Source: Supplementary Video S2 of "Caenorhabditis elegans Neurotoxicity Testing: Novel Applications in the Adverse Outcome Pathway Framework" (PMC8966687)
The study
A methods paper giving behavioural and morphological protocols to test whether chemicals harm the acetylcholine and dopamine systems of C. elegans. One protocol is the aldicarb assay: aldicarb blocks acetylcholinesterase, the enzyme that breaks down acetylcholine, and worms on aldicarb agar are scored for paralysis.

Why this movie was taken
To show how worms are scored in the aldicarb assay. Adult wild-type worms, grown on agar with OP50 bacteria, are on agar containing 0.5 mM aldicarb. The scorer may prod a worm's head with a poking lash (usually an eyelash stuck to a pipette tip). Transmitted light, stereo microscope, no fluorescent marker; stated magnification 20X. The first and last frames differ in brightness and number of worms, so the file may join separate clips. No scale bar, clock or time on aldicarb is given; playback speed is not stated.

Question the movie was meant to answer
How does each worm move, on its own and when its head is touched, and how would it be scored?

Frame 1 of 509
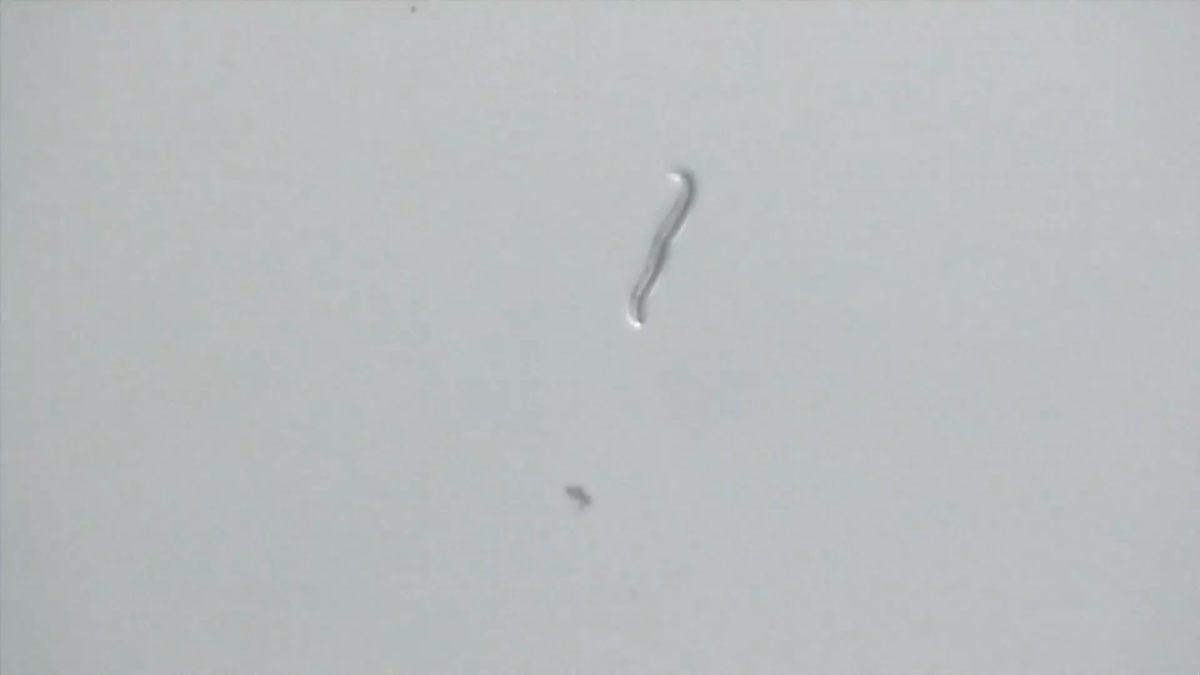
The system is the neuromuscular circuit that bends an adult worm. Cholinergic motor neurons in the nerve cord release acetylcholine onto body-wall muscle on one side and also excite GABA neurons that relax the opposite side, so alternating dorsal and ventral contractions travel along the body as a crawling wave. Acetylcholinesterase normally clears the transmitter so each muscle can relax before the next bend. Aldicarb blocks that enzyme; acetylcholine builds up, and in earlier work muscles progressively over-contract until the worm shortens and stops moving. Touching the head tests what remains: mechanosensory neurons there drive command interneurons that normally trigger backing, so a worm that fails to move after a prod is probably limited at the muscle rather than merely resting.

Here a lone adult lies with a nearly straight midbody and curls only at its two ends, instead of the deep, even S-wave of a freely crawling worm. That flattened posture would fit muscle contracting on both sides at once, but a pause can look similar, and a single frame shows no movement. Head and tail cannot be told apart yet, and no lash is in view, so the worm cannot be scored from posture alone.

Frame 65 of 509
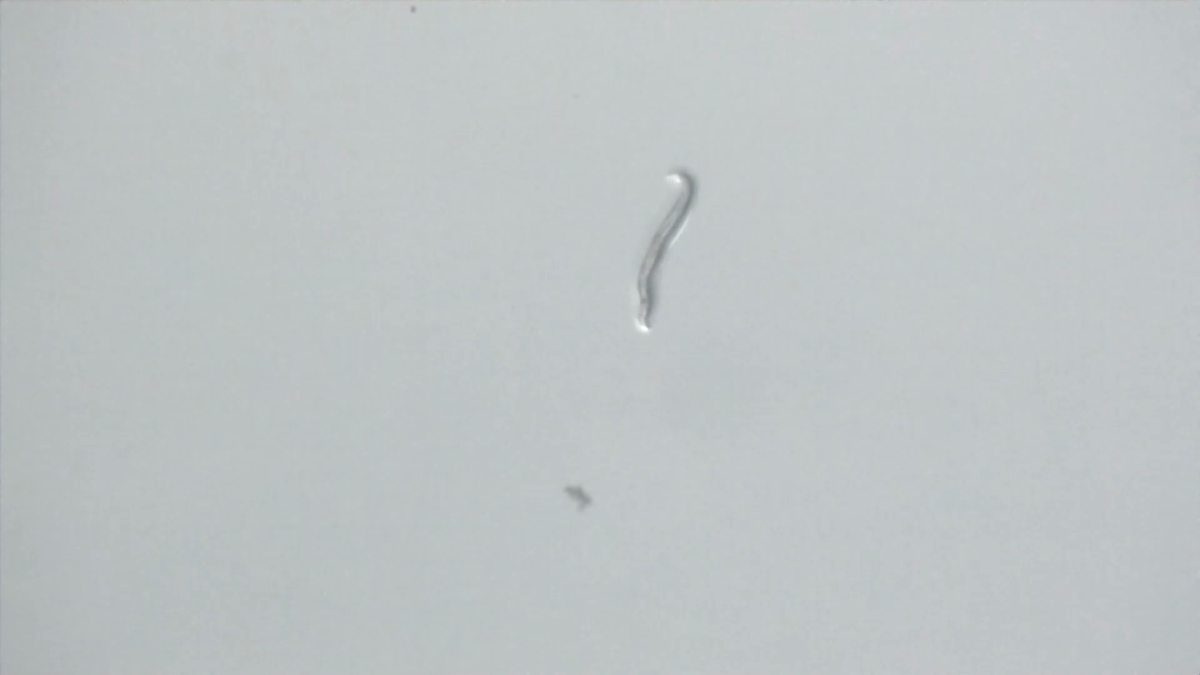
The worm is still driving muscle at one end while the rest of its body does not crawl. That end bends to one side, partly straightens, bends again, then hooks briefly the other way before pointing nearly along the body axis. The midbody changes only slightly and the opposite curled end stays put, so no bending wave travels down the body and the worm gains no ground. The active end is probably the head, which settles the earlier doubt about orientation only provisionally, and its curl in the first frame was one moment of a swing.

Head and neck muscles receive input from nerve-ring motor neurons, whereas most body muscle is driven from the nerve cord. A likely explanation is that excess acetylcholine has left body muscle too contracted to alternate, while head muscle can still relax between bends. A pause with foraging-like head movement would look similar. No lash has touched the worm, so lack of crawling alone does not establish paralysis.

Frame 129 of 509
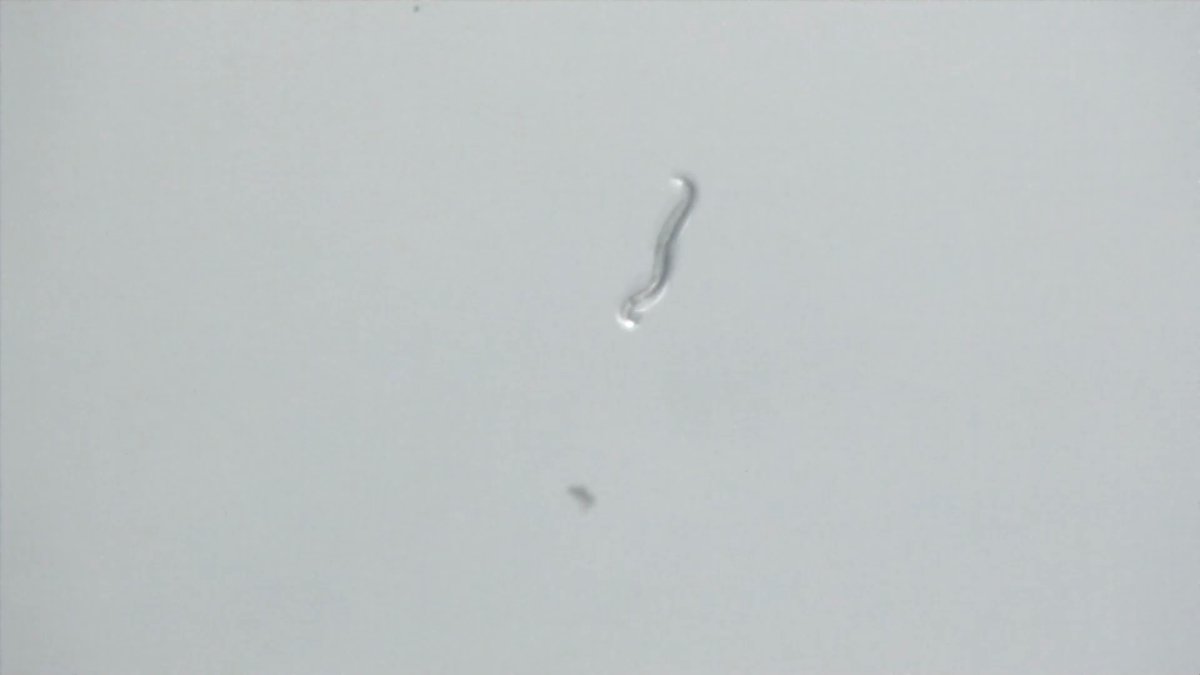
The worm now sends a head bend partway into its body, but the wave dies out before it can move the animal. The presumed head swings to one side and deepens until it lies almost at right angles to the trunk. Its tip then turns back, leaving that bend in the neck and a counter-bend in front of it, while the midbody gains a shallow curve. The far end keeps its hook and its place, so the worm gains no ground.

This softens my earlier suggestion that body muscle can no longer alternate: the muscle just behind the head still can, at least weakly. In other work, stretch-sensitive coupling between neighbouring motor neurons passes each bend backward. Here, muscle held tense by excess acetylcholine probably resists that relay, although weak forward drive in a pausing worm could also let it fade. With spontaneous movement and no lash yet, the worm is impaired but not shown to be paralysed.

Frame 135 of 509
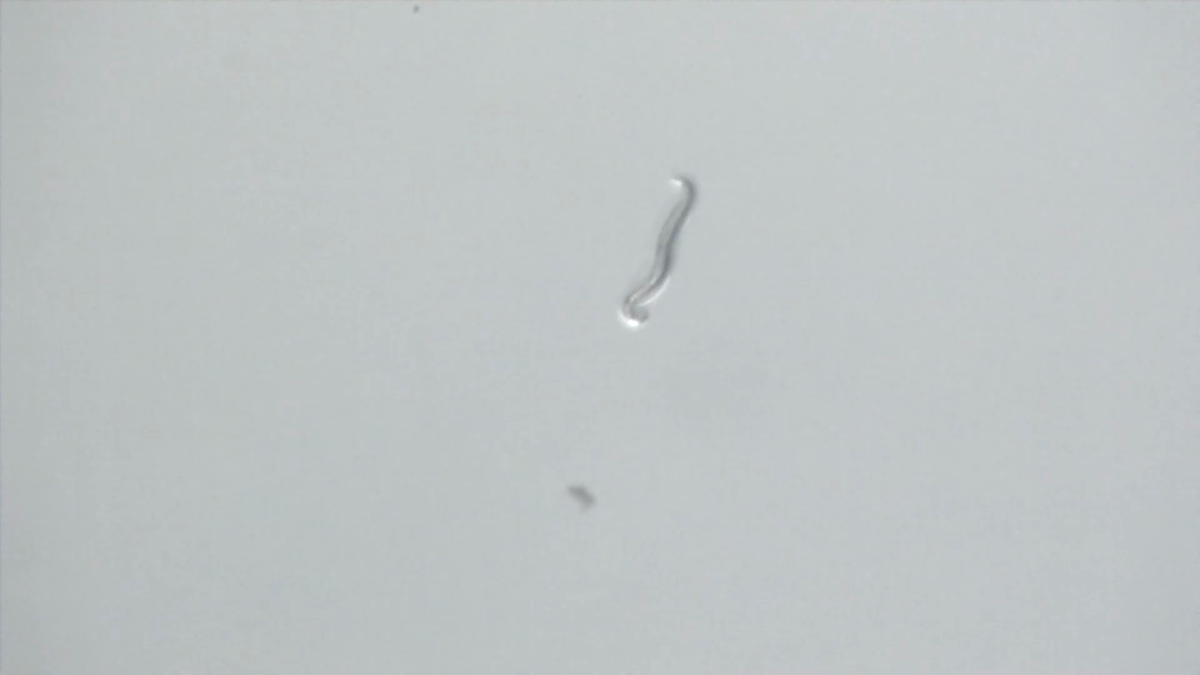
The worm is tightening the counter-bend at the tip of its presumed head while the neck behind stays bent the opposite way. The tip begins pointing away from the trunk, then curls steadily round into a small hook over these few frames. The neck, midbody and far end hold their shape and place, so this stays a local head movement with no new wave passing back.

To fold this tightly, muscle on the inside of the hook must shorten while muscle on the outside yields, so the foremost muscle is not locked on both sides. In other work, the front head muscles take their input from the nerve ring alone, and neck muscles from both the nerve ring and the nerve cord. That arrangement could let the tip reverse while the neck holds its bend. Aldicarb-induced tension may be holding the neck, but so short an interval cannot separate that from a normal pause. Nothing visibly touches the worm, so the bend appears spontaneous and counts against complete paralysis.

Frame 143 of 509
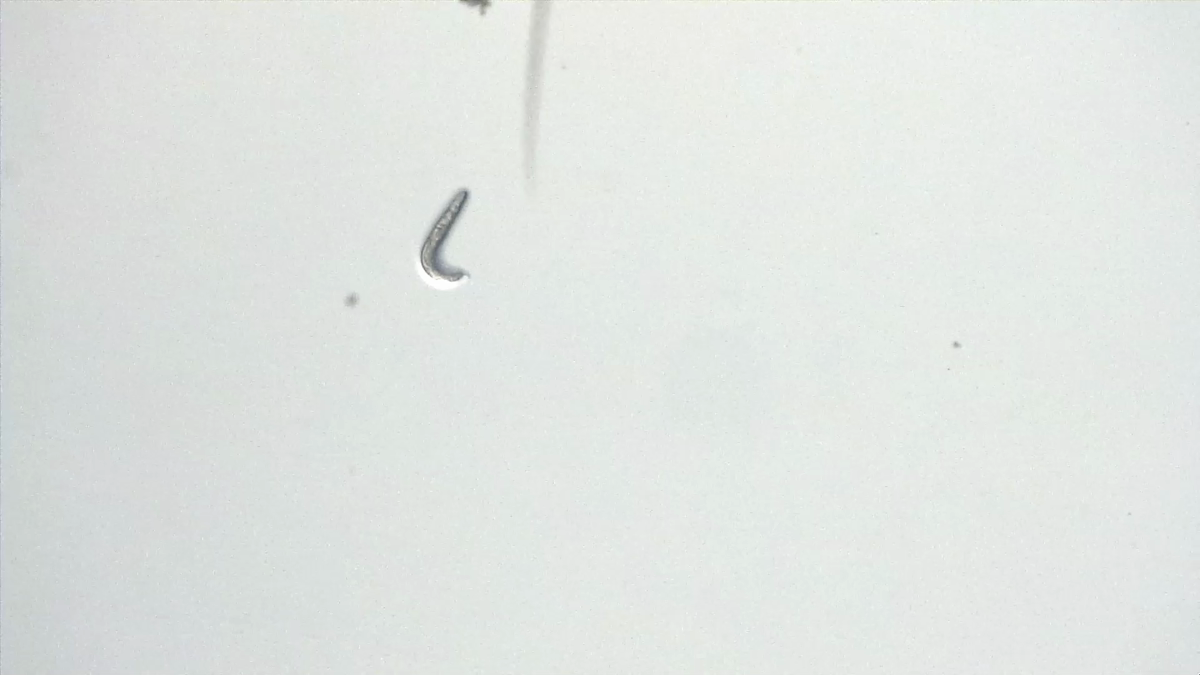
A new test begins here on what is almost certainly a different worm, because the footage cuts to another clip and none of the posture change is movement by the first animal. That first worm was never touched in its clip, and its spontaneous head bending argues against scoring it as paralysed.

The new worm holds one bend, with a nearly straight trunk and one end turned to the side, rather than the alternating curves of crawling. It looks short and stout, as expected if excess acetylcholine keeps body-wall muscle contracted along its length, but magnification may differ between clips, so shortening cannot be measured. The blunter end is probably the head and the finer end the tail.

The lash hangs near the presumed head without visible contact. Gentle-touch neurons in the front of the body respond to skin deformation, so the backing circuit has probably not yet been tested, and this worm cannot be scored.

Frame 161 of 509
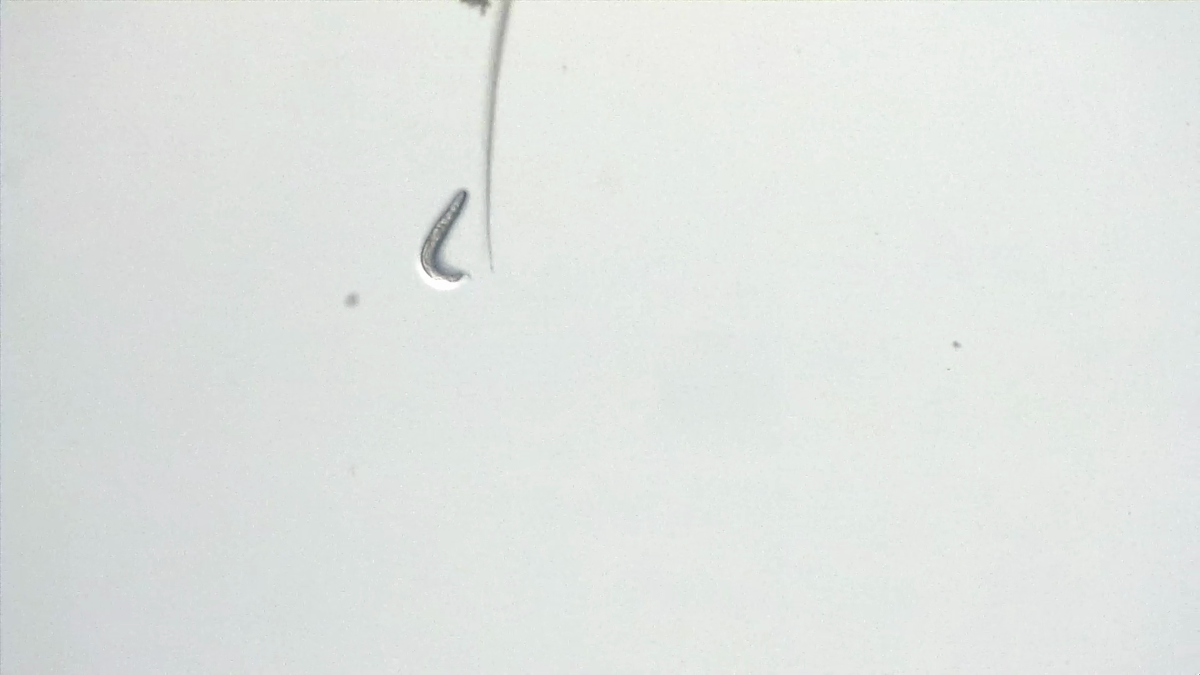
The worm does not respond to its first prod: neither backing nor a forward escape follows as the lash sweeps across its body and lifts away. The lash overlies the presumed head and the hooked far end, then briefly draws out the edge of the liquid film beside that hook, which springs back once the lash leaves. Contact with the film there is therefore clear, but force on the cuticle, especially at the head, is less certain.

In untreated worms, gentle-touch neurons at the front trigger backing and those in the tail trigger forward movement, so a felt touch at either end should have moved this animal. Its trunk and single bend instead keep their shape and place, as expected if accumulated acetylcholine holds body muscle contracted so that command signals cannot produce alternating bends. A touch too light to excite the sensory neurons would look the same. The result leans toward paralysis, but firmer, repeated head touches are needed to score it.

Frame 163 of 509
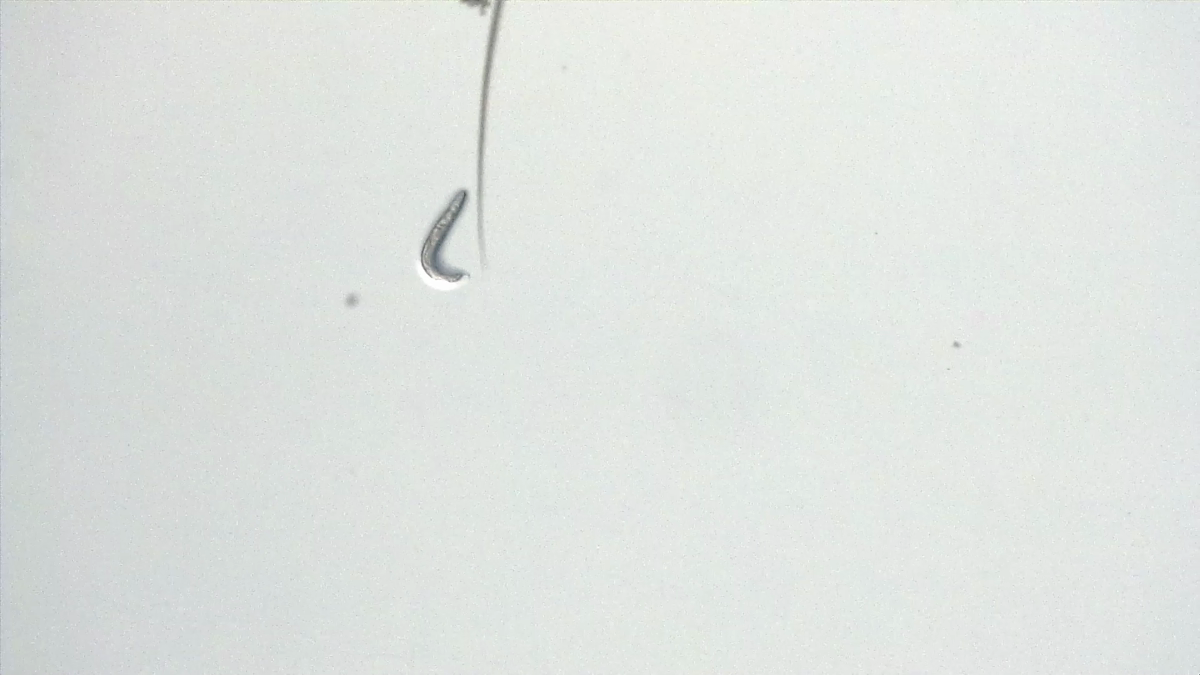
The worm stays still between prods, its trunk and single bend unchanged while the lash drifts back alongside it without visibly touching the presumed head or the hooked end. No delayed escape has followed the first sweep so far. In untreated worms, touch neurons recruit the command interneurons and backing usually begins within about a second, but these few frames are too short to add much to that negative result.

A bend held without drift still fits body muscle kept in tension by accumulated acetylcholine, though a resting worm would look the same over so brief a span. The lash is probably being repositioned for another touch, and until it presses on the head the score remains open.

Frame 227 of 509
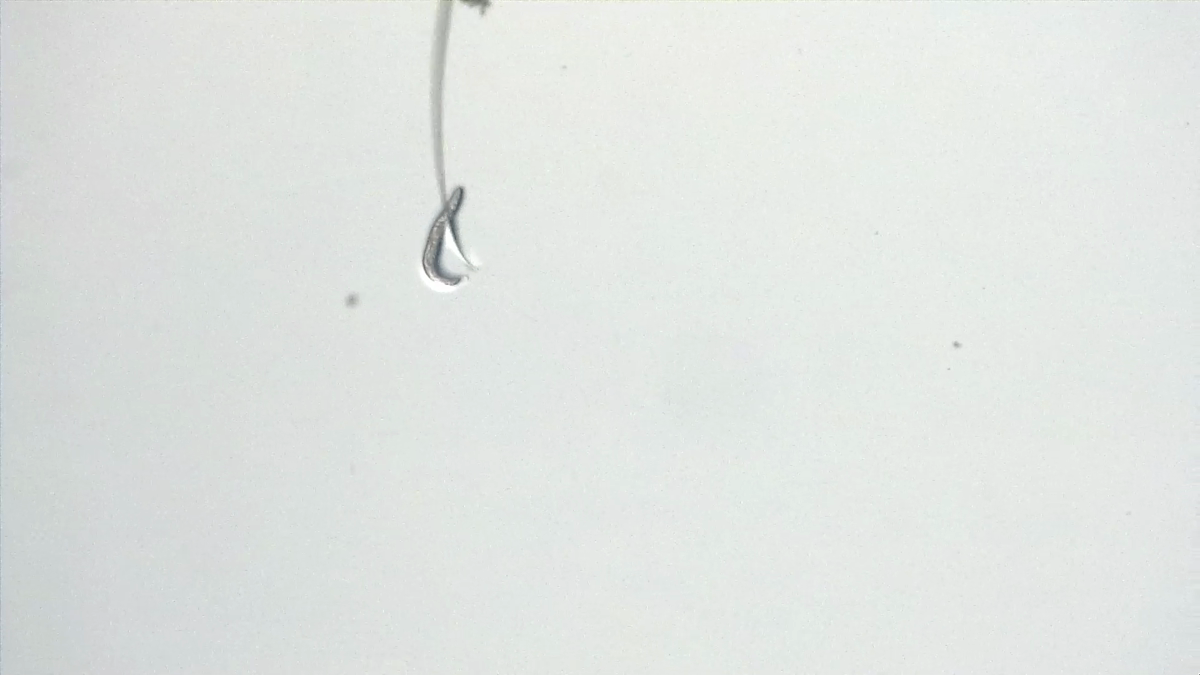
The worm fails to respond to a second, more convincing touch. The lash comes down across the tip of the presumed head, and liquid bridges the gap between hair and body, so contact is better supported than in the first sweep. The body shifts by only about a tenth of its width, mostly while the hair is on it, and the single bend keeps its form after the lash lifts. That small step is probably a passive tug by the hair and its liquid film, though slight easing of muscle cannot be excluded. Neither backing nor a delayed escape follows before a third touch lands just behind the head.

In untreated worms, anterior touch neurons excite backing command interneurons, which drive cholinergic A-type motor neurons. Aldicarb leaves those synapses flooded with acetylcholine, so added release probably cannot impose alternating bends on muscle already held contracted. Prolonged exposure may also desensitise acetylcholine receptors.

Unlike the first worm, this one shows no spontaneous head bending either, which strengthens the case for paralysis. A dead worm would look similar, a brief twitch could be missed, and the response to the newest touch is not yet readable.

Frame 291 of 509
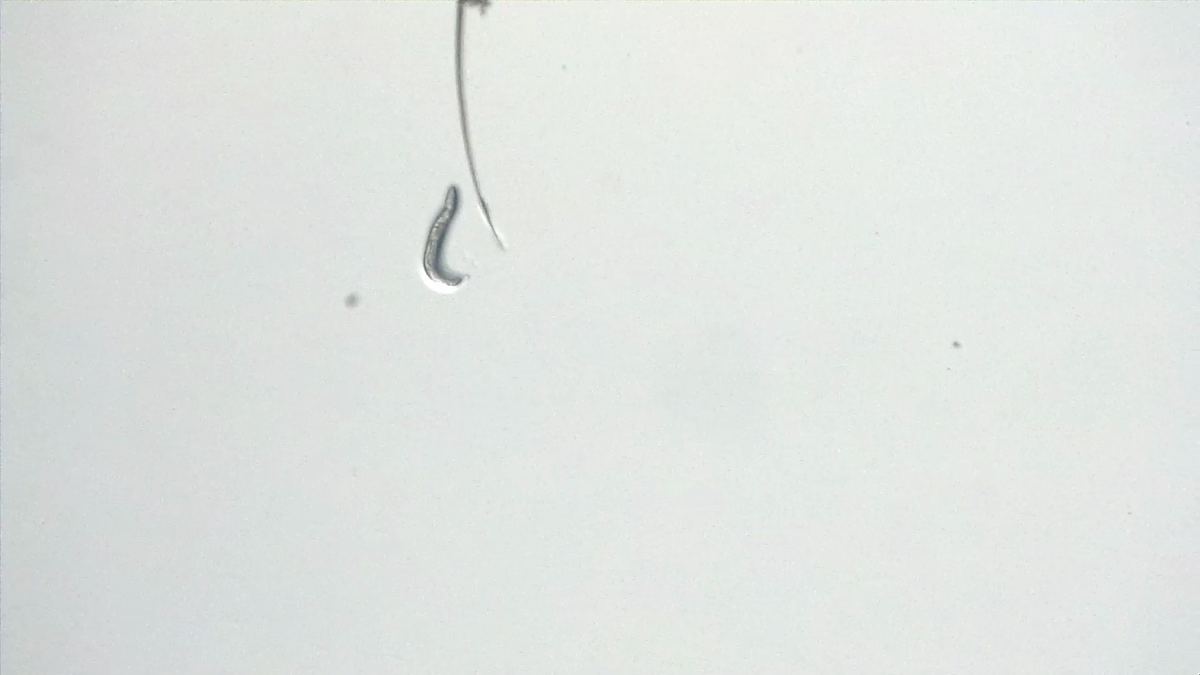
The worm fails the third touch as well, because contact on and just behind the presumed head brings neither backing nor a delayed escape, yet the touch leaves its head bent aside. The lash crosses the neck, moves up over the head tip and slides off along one flank. As it does so, the head jumps away from the hair by about a third of its own width within one or two frames. It stays there after the lash lifts, so a slight new bend remains at the neck while the trunk and hook keep their form.

The shift arises under the hair and does not change once the hair is gone, so it is probably a passive push. A pressurised body would tend to spring back, so surface liquid or muscle tension may be holding the new bend. A weak withdrawal by head and neck muscles cannot be excluded. Either way the touch did deform the body, making too light a contact a less likely reason for silence.

Probably the command reaches muscle already kept contracted by accumulated acetylcholine, but failure higher in the circuit, or death, would look the same. One published protocol scores paralysis when a worm neither moves nor pumps within five seconds of two tail and two head prods (PMC5148073). This worm now probably qualifies on body movement, pending any further touch, but pumping is not readable here.

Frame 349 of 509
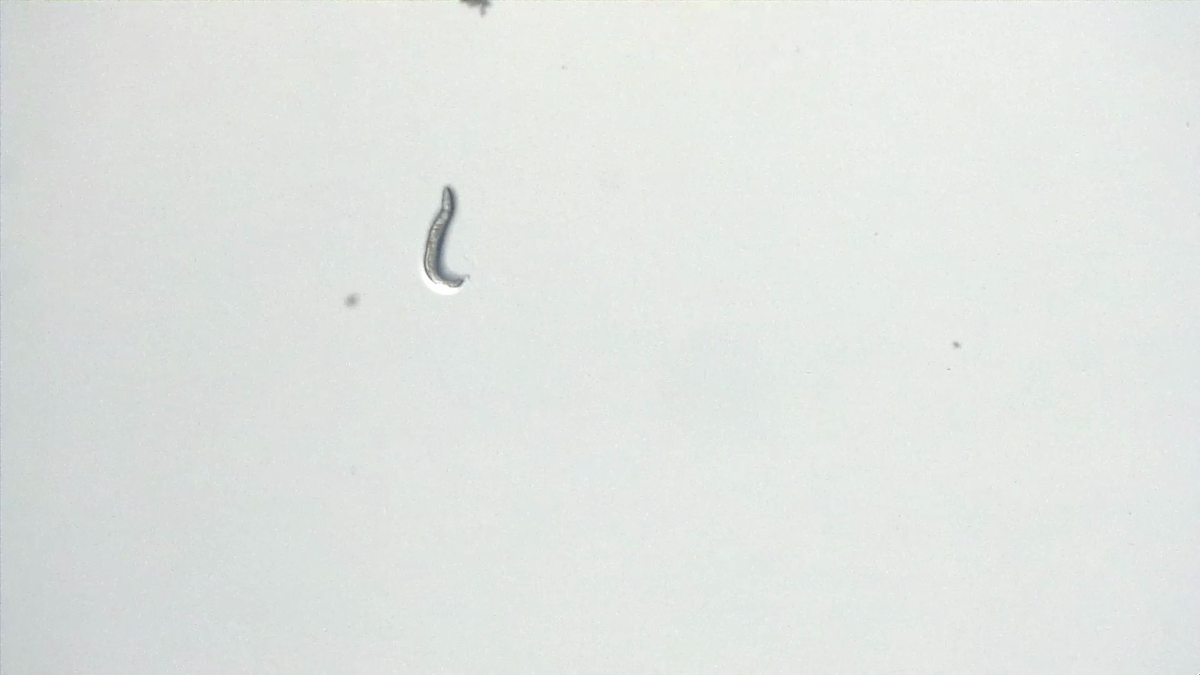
The worm keeps its trunk and hook contracted through another pass, but its presumed head is pushed over a second time. The lash runs alongside, then overlies the head tip. The head ends up leaning further in the same direction, away from the hair, by about a fifth of its width. As after the third touch, the lean persists unchanged once the lash is withdrawn.

Both steps occurred during contact, both point away from the hair, and the head was still between them. That timing favours passive displacement, with surface liquid or tense muscle then holding the head where it was left. A local response is not excluded: in untreated worms, touch to the side of the nose can evoke head withdrawal through OLQ and IL1 sensory neurons and head-muscle bending, separately from backing (PMC4281349). Either way, no bend travels into the body and no backing follows.

The lash also leaves a fading mark on the surface beside the hook, so some of its force missed the worm. Body paralysis remains the likely reading, but because the head shifts could be active, strict scoring is less secure and death is not established.

